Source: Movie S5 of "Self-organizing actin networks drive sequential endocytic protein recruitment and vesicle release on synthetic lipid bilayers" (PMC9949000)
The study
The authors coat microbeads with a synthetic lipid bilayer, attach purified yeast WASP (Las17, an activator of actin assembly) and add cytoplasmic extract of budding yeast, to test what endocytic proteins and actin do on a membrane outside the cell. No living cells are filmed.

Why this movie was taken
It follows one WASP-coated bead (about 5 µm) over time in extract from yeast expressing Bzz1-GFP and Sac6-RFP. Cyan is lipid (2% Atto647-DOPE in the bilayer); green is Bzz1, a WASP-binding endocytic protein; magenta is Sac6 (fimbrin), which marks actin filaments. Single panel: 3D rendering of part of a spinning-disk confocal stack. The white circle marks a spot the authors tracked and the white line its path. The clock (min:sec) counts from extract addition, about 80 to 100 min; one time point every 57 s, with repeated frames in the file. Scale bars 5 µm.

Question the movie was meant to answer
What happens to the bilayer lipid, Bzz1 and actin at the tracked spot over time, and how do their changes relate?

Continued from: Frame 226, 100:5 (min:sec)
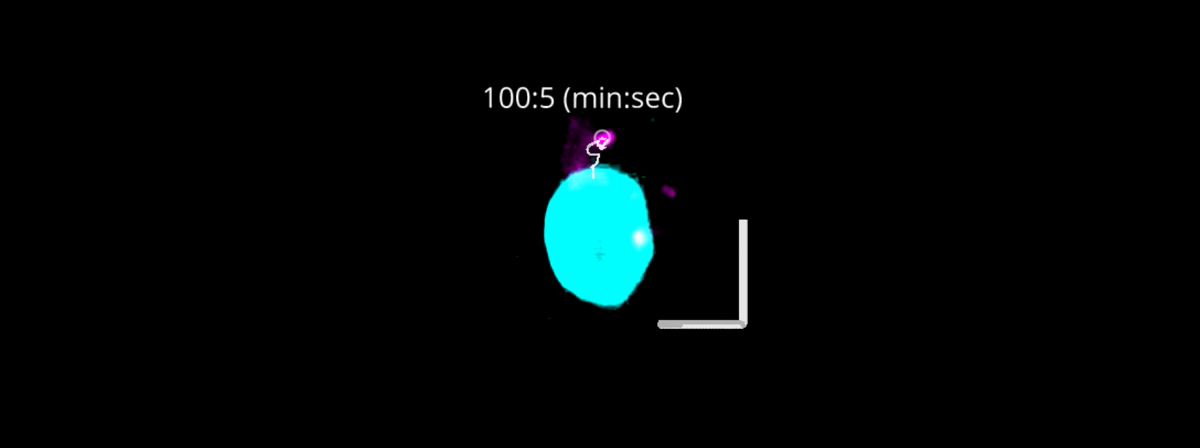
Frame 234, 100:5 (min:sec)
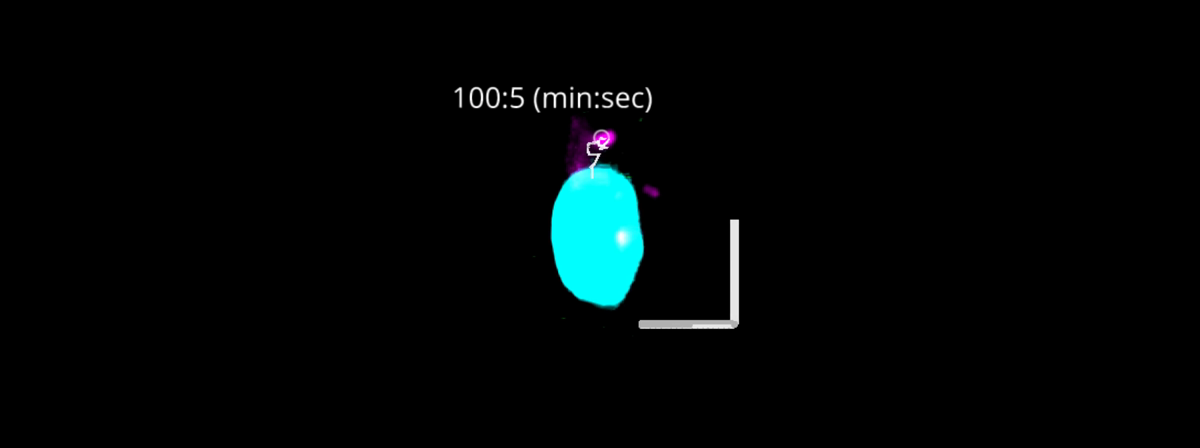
The actin and bilayer have not visibly changed, because the clock stays at 100:05 while the view turns. The central flecks in the lipid fade out completely as the bead narrows. The bilayer has not resealed: more labelled membrane now lies along each line of sight and covers its weakly labelled part, which fits the earlier reading.

The flank Sac6 patch moves deeper over the lipid and its faint outward tail disappears behind or in front of it, while the smaller Sac6 patch draws nearer the edge but keeps a clear gap. Neither has docked. The tracked Sac6 structure still stands clear, without visible lipid or distinct Bzz1, beside the faint network and its pale base.

The tiny Bzz1-channel specks shift with the turn, so they belong to the recorded volume. They still match no compact Sac6 structure, and noise in a single time point would rotate the same way, so they are not evidence of Bzz1 recruitment.

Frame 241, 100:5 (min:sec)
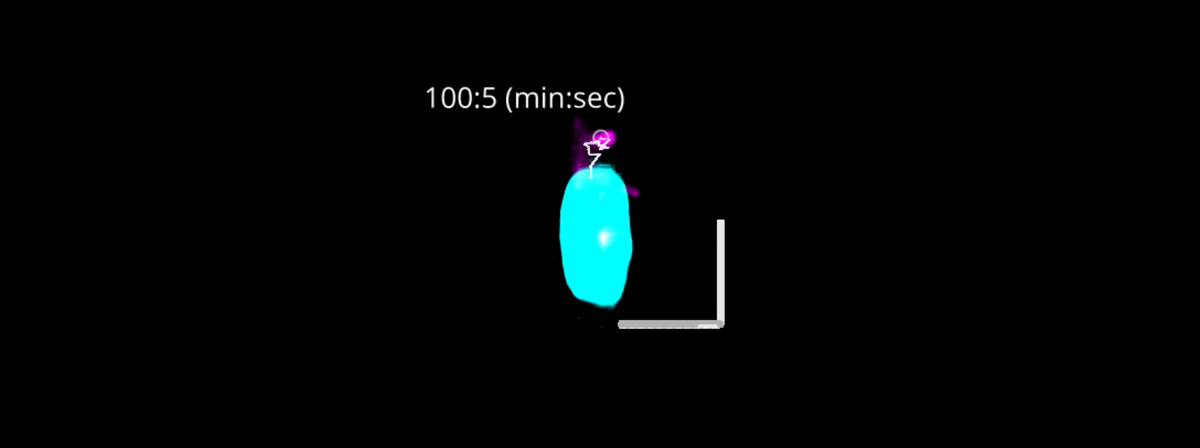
The actin and bilayer have not visibly changed, because the clock stays at 100:05 while the view turns. The smaller Sac6 patch, separated by a clear gap at the start of this turn, now meets the lipid edge, and only its inner end turns pale. This repeats the overlap effect seen before, so the actin has neither docked nor recruited detectable Bzz1. The flank Sac6 patch crosses toward the middle of the lipid and stays white for the same reason.

The faint Sac6 network thins to a narrow strip yet still meets the membrane near the pale area, which remains consistent with a base on or near the Las17-coated surface. Its thinness need not mean that the actin forms a sheet, because the partial stack may cut off its depth just as it narrows the bead. The tracked Sac6 structure still stands clear, without visible lipid or distinct Bzz1, and no bridge to the network is resolved.

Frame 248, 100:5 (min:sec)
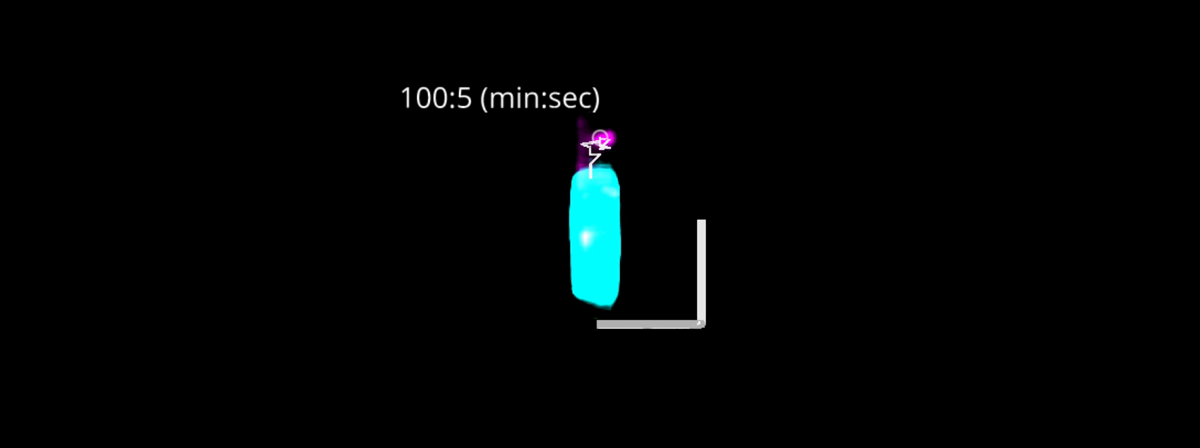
The actin and bilayer have not visibly changed, because the clock stays at 100:05 while the view turns nearly edge-on. The smaller Sac6 patch slides fully behind or in front of the lipid and becomes a pale streak, and the flank Sac6 patch crosses the bead's middle. Neither has docked, and neither shows detectable Bzz1.

This view exposes depth that the face-on view hid. The tracked structure's path spreads roughly 1.4 µm sideways here, so the face-on shift of about 0.4 µm after 93:23 left out movement in depth. Coarse axial sampling could inflate it, but tight tethering now looks less certain. The faint Sac6 network lies toward one face of the imaged volume, with the tracked structure about 1 µm away across it and no bridge resolved.

The bilayer's flat, parallel sides, only about 2.3 µm apart, strengthen the partial-stack reading. Actin or lipid leaving elsewhere on the bead would have gone unseen.

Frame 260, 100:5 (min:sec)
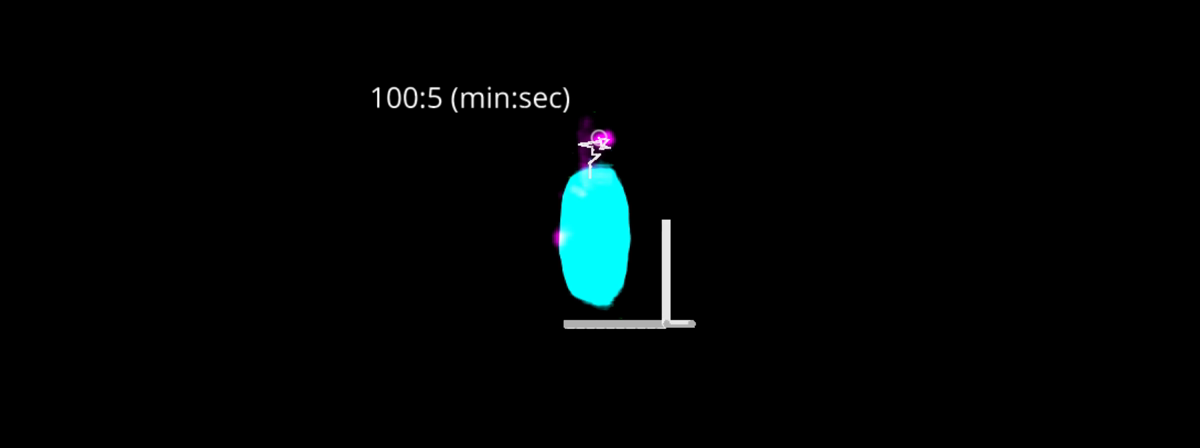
The actin and bilayer have not visibly changed, because the clock stays at 100:05 while the view turns past edge-on. The flank Sac6 patch crosses to the bead's opposite edge and begins to emerge. The part beyond the lipid shows Sac6 alone while the rest stays white, so overlap again accounts for the pallor without detectable Bzz1. The smaller Sac6 patch drifts across the lipid in the same direction as a pale streak, as expected if both patches lie on the same side of the rotation axis. Neither is crawling over the membrane.

The tracked Sac6 structure still stands clear of the bilayer, without visible lipid or distinct Bzz1. Its path keeps a sideways spread of about 1.5 µm, so the movement in depth noted before does not depend on one exact viewing angle, though coarse axial sampling remains a concern. The faint Sac6 network now projects slightly nearer to it, but no bridge is resolved and tethering remains a guess.

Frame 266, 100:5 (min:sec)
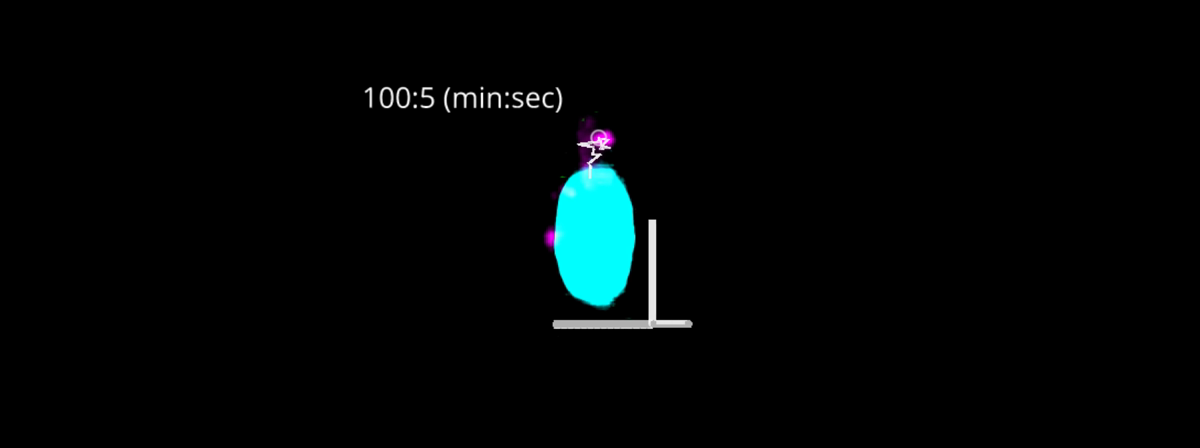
The actin and bilayer have not visibly changed, because the clock stays at 100:05 while the view turns away from edge-on. The flank Sac6 patch comes almost wholly out from the lipid and its white overlap shrinks to a faint rim, so this side view again shows Sac6 without detectable Bzz1. The pale streak of the smaller Sac6 patch slides to the bilayer's edge, where a trace of Sac6 alone starts to show, and a dimmer fragment separates beyond it. A Bzz1-channel speck also clears the edge nearby but coincides with neither, so it still does not show recruitment.

The tracked Sac6 structure keeps its gap from the membrane, with no visible lipid. Its signal is centred roughly 0.3 µm to one side of the tracked position in this view, so part of the depth wandering I described may be tracking error, and it says less about tethering than I suggested.

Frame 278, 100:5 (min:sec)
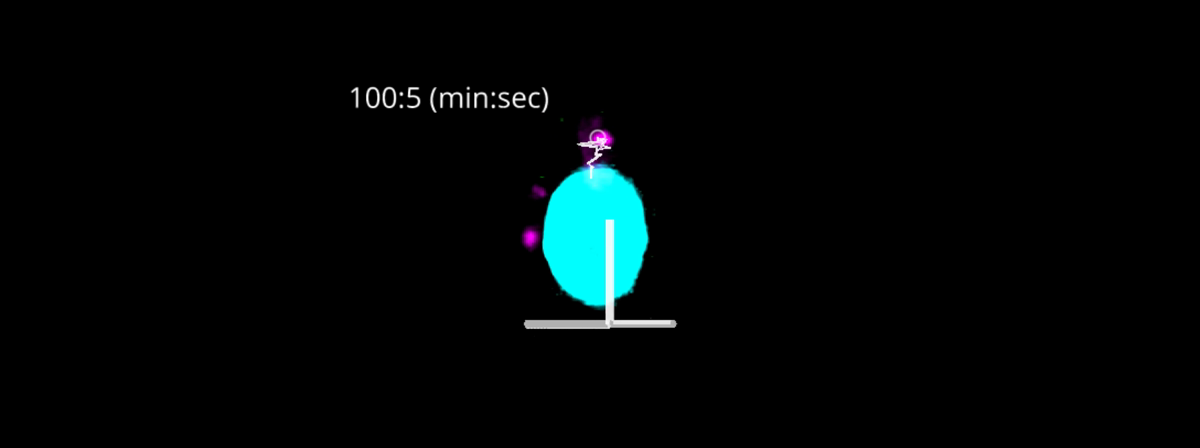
The actin and bilayer have not visibly changed, because the clock stays at 100:05 while the view turns back toward the bead's face. The flank Sac6 patch, which still had a faint pale rim at the start, now stands about 0.6 to 0.7 µm beyond the lipid edge with a dark gap. The smaller Sac6 patch goes from pale streak to fully separate actin. Both are again free of visible lipid and detectable Bzz1, which supports detached actin and shows that the streak's pallor came from overlap. The nearest Bzz1-channel speck stays well apart from the smaller patch, so it still gives no sign of recruitment.

The tracked Sac6 structure also keeps its gap from the membrane. Its offset from the tracked position shrinks with the turn, so the mismatch probably lies mostly in depth, where axial sampling is poorest. The pale base beneath the faint Sac6 network persists, without showing whether assembly continues.

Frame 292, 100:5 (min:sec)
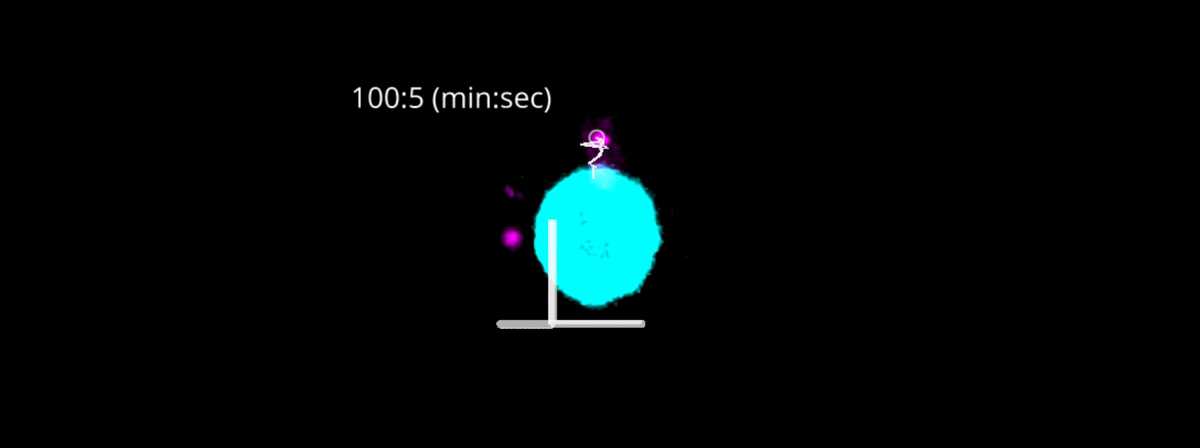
The actin and bilayer have not visibly changed, because the clock stays at 100:05 while the view turns further toward the bead's face. The flank Sac6 patch now projects about 1.1 µm beyond the lipid edge, as it did at this stage of the earlier turn, and the smaller Sac6 patch again resolves into two pieces. Both remain detached actin without visible lipid or detectable Bzz1.

The dim flecks in the middle of the lipid return in the same place and darken as the bilayer's outline widens. Their return with angle shows that they are a fixed feature of this time point, not membrane being removed during the turn. They were nearly absent before about 92 minutes in the face-on view and spread up to 100:05, so they mark lipid signal that really declined, through bleaching or slow lipid loss. Neither Sac6 nor Bzz1 marks them.

The lower part of the faint Sac6 network and the pale base shift together to one side of the tracked structure, which stays clear of the bilayer. This again favours a network base at or near the Las17-coated membrane, but no bridge to the tracked structure is resolved, so tethering remains a guess.

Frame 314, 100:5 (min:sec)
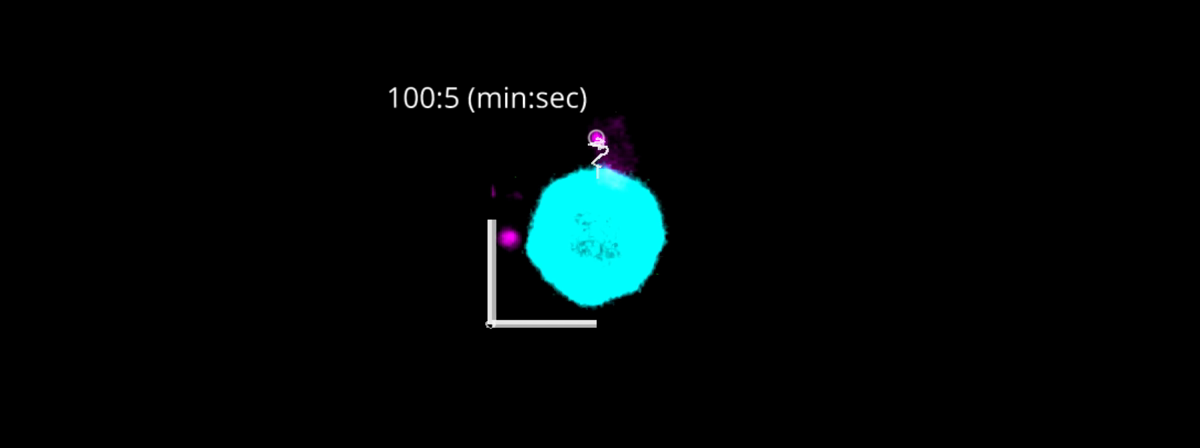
The actin and bilayer have not visibly changed, because the clock stays at 100:05 while the view turns nearly face-on. The two pieces of the smaller Sac6 patch now project about 1.2 µm apart, up from roughly 0.5 µm. They are better read as two separate actin structures in the extract than as one patch, and neither shows lipid or detectable Bzz1.

The flank Sac6 patch lies about 0.9 µm beyond the lipid edge, still detached. Its narrower gap reflects the bilayer's widening outline, not actin returning.

The tracked Sac6 structure again sits at its tracked position, and its path looks narrower, so much of the spread seen edge-on lay in depth, where tracking is least reliable. The faint Sac6 network and its pale base now lie clearly to one side of it. That still fits a network rooted at or near the Las17-coated membrane, but no bridge is resolved. The central lipid flecks spread with the angle, unmarked by Sac6 or Bzz1, as expected for the thinnest view through the shell.

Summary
Yeast endocytic actin assembly is rebuilt here on a bead: Las17 on a lipid bilayer supplies the nucleation cue, and extract supplies actin, Sac6 and Bzz1. In other work, Las17-coated beads in yeast extract grow branched actin that contains the cell's crosslinkers, Sac6 included (PMC6834286).

At 80:00 Sac6 is already faintly gathered at the tracked site, and it brightens there before the lipid moves. By 83:50 lipid and Sac6 share a spot at the bead's edge. At 85:44 the spot is outside but still joined by a faint lipid bridge, after a step of about 0.4 µm in one minute; by 87:39 there is a clear gap. Lipid holds until 88:37, then fades and is gone by 93:23. Sac6 persists to 100:05, creeping outward beside a faint Sac6 network whose base near the bilayer keeps gaining Sac6. Actin probably pushed the lipid outward.

The rotation at 100:05 adds no biological time. It confirms that the tracked actin and other compact Sac6 patches are separated from the visible bilayer, and that pallor over lipid can arise from overlap alone. The file later returns to 80:00 and turns again: the pale Sac6 stays within about 0.25 µm of the tracked mark, which supports actin at the site from the start.

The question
The movie answers this partly. Sac6 accumulates first (from 80:00), lipid and Sac6 bulge together (83:50) and leave the bead (85:44 to 87:39). Sac6 rises until about 88 minutes while lipid holds; lipid then falls from 88:37 to nothing by 93:23, and Sac6 remains through 100:05. This supports actin-associated removal of lipid, followed by lipid loss before actin loss.

Bzz1 is not resolved. Saturated lipid hides it completely on the bead, and the released spot shows no Bzz1 signal beyond what lipid and Sac6 explain. Another bead of the study, filmed without lipid, has a Bzz1 coat at 80:00 before most Sac6 gathers, so Bzz1 may well precede actin here, but this movie cannot show it. Nor does it show scission directly, or separate lipid dispersal from bleaching: the bilayer also dims in patches, mainly after 92 minutes. It follows one spot on one bead, without a control.

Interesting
1. The lipid lies on the far side of Sac6 from the bead at every time point from 85:44 to 92:26, by less than 0.2 µm. Because the extract stands in for cytoplasm, this matches the direction of an endocytic vesicle, with actin growing behind it. Moderately sure, since a small misalignment between channels could add to so short an offset. Inhibiting Arp2/3 should stop departure; electron tomography could distinguish a vesicle, tubule or torn bilayer.

2. Sac6 lasts nearly seven minutes after lipid disappears, whereas actin in endocytic patches of living fission yeast lasts about 20 s (PMC6977972). Old extract may lack ATP or disassembly activity, or Las17 may have left with the actin. The persistence is clear; its cause is a guess. Adding fresh ATP or cofilin, labelling Las17, and pulsing in differently labelled actin would test these.

3. A Sac6 patch off the bead grows without visible lipid, mainly between 84:47 and 87:39 and again between 93 and 99 minutes, but it dips at 89:34 and halves at 100:05. It could carry detached Las17 or be merging filaments. Low confidence, since the dips suggest drift through the partial stack, which could also mimic growth. Full-depth imaging with labelled Las17, and beads lacking Las17, would help.

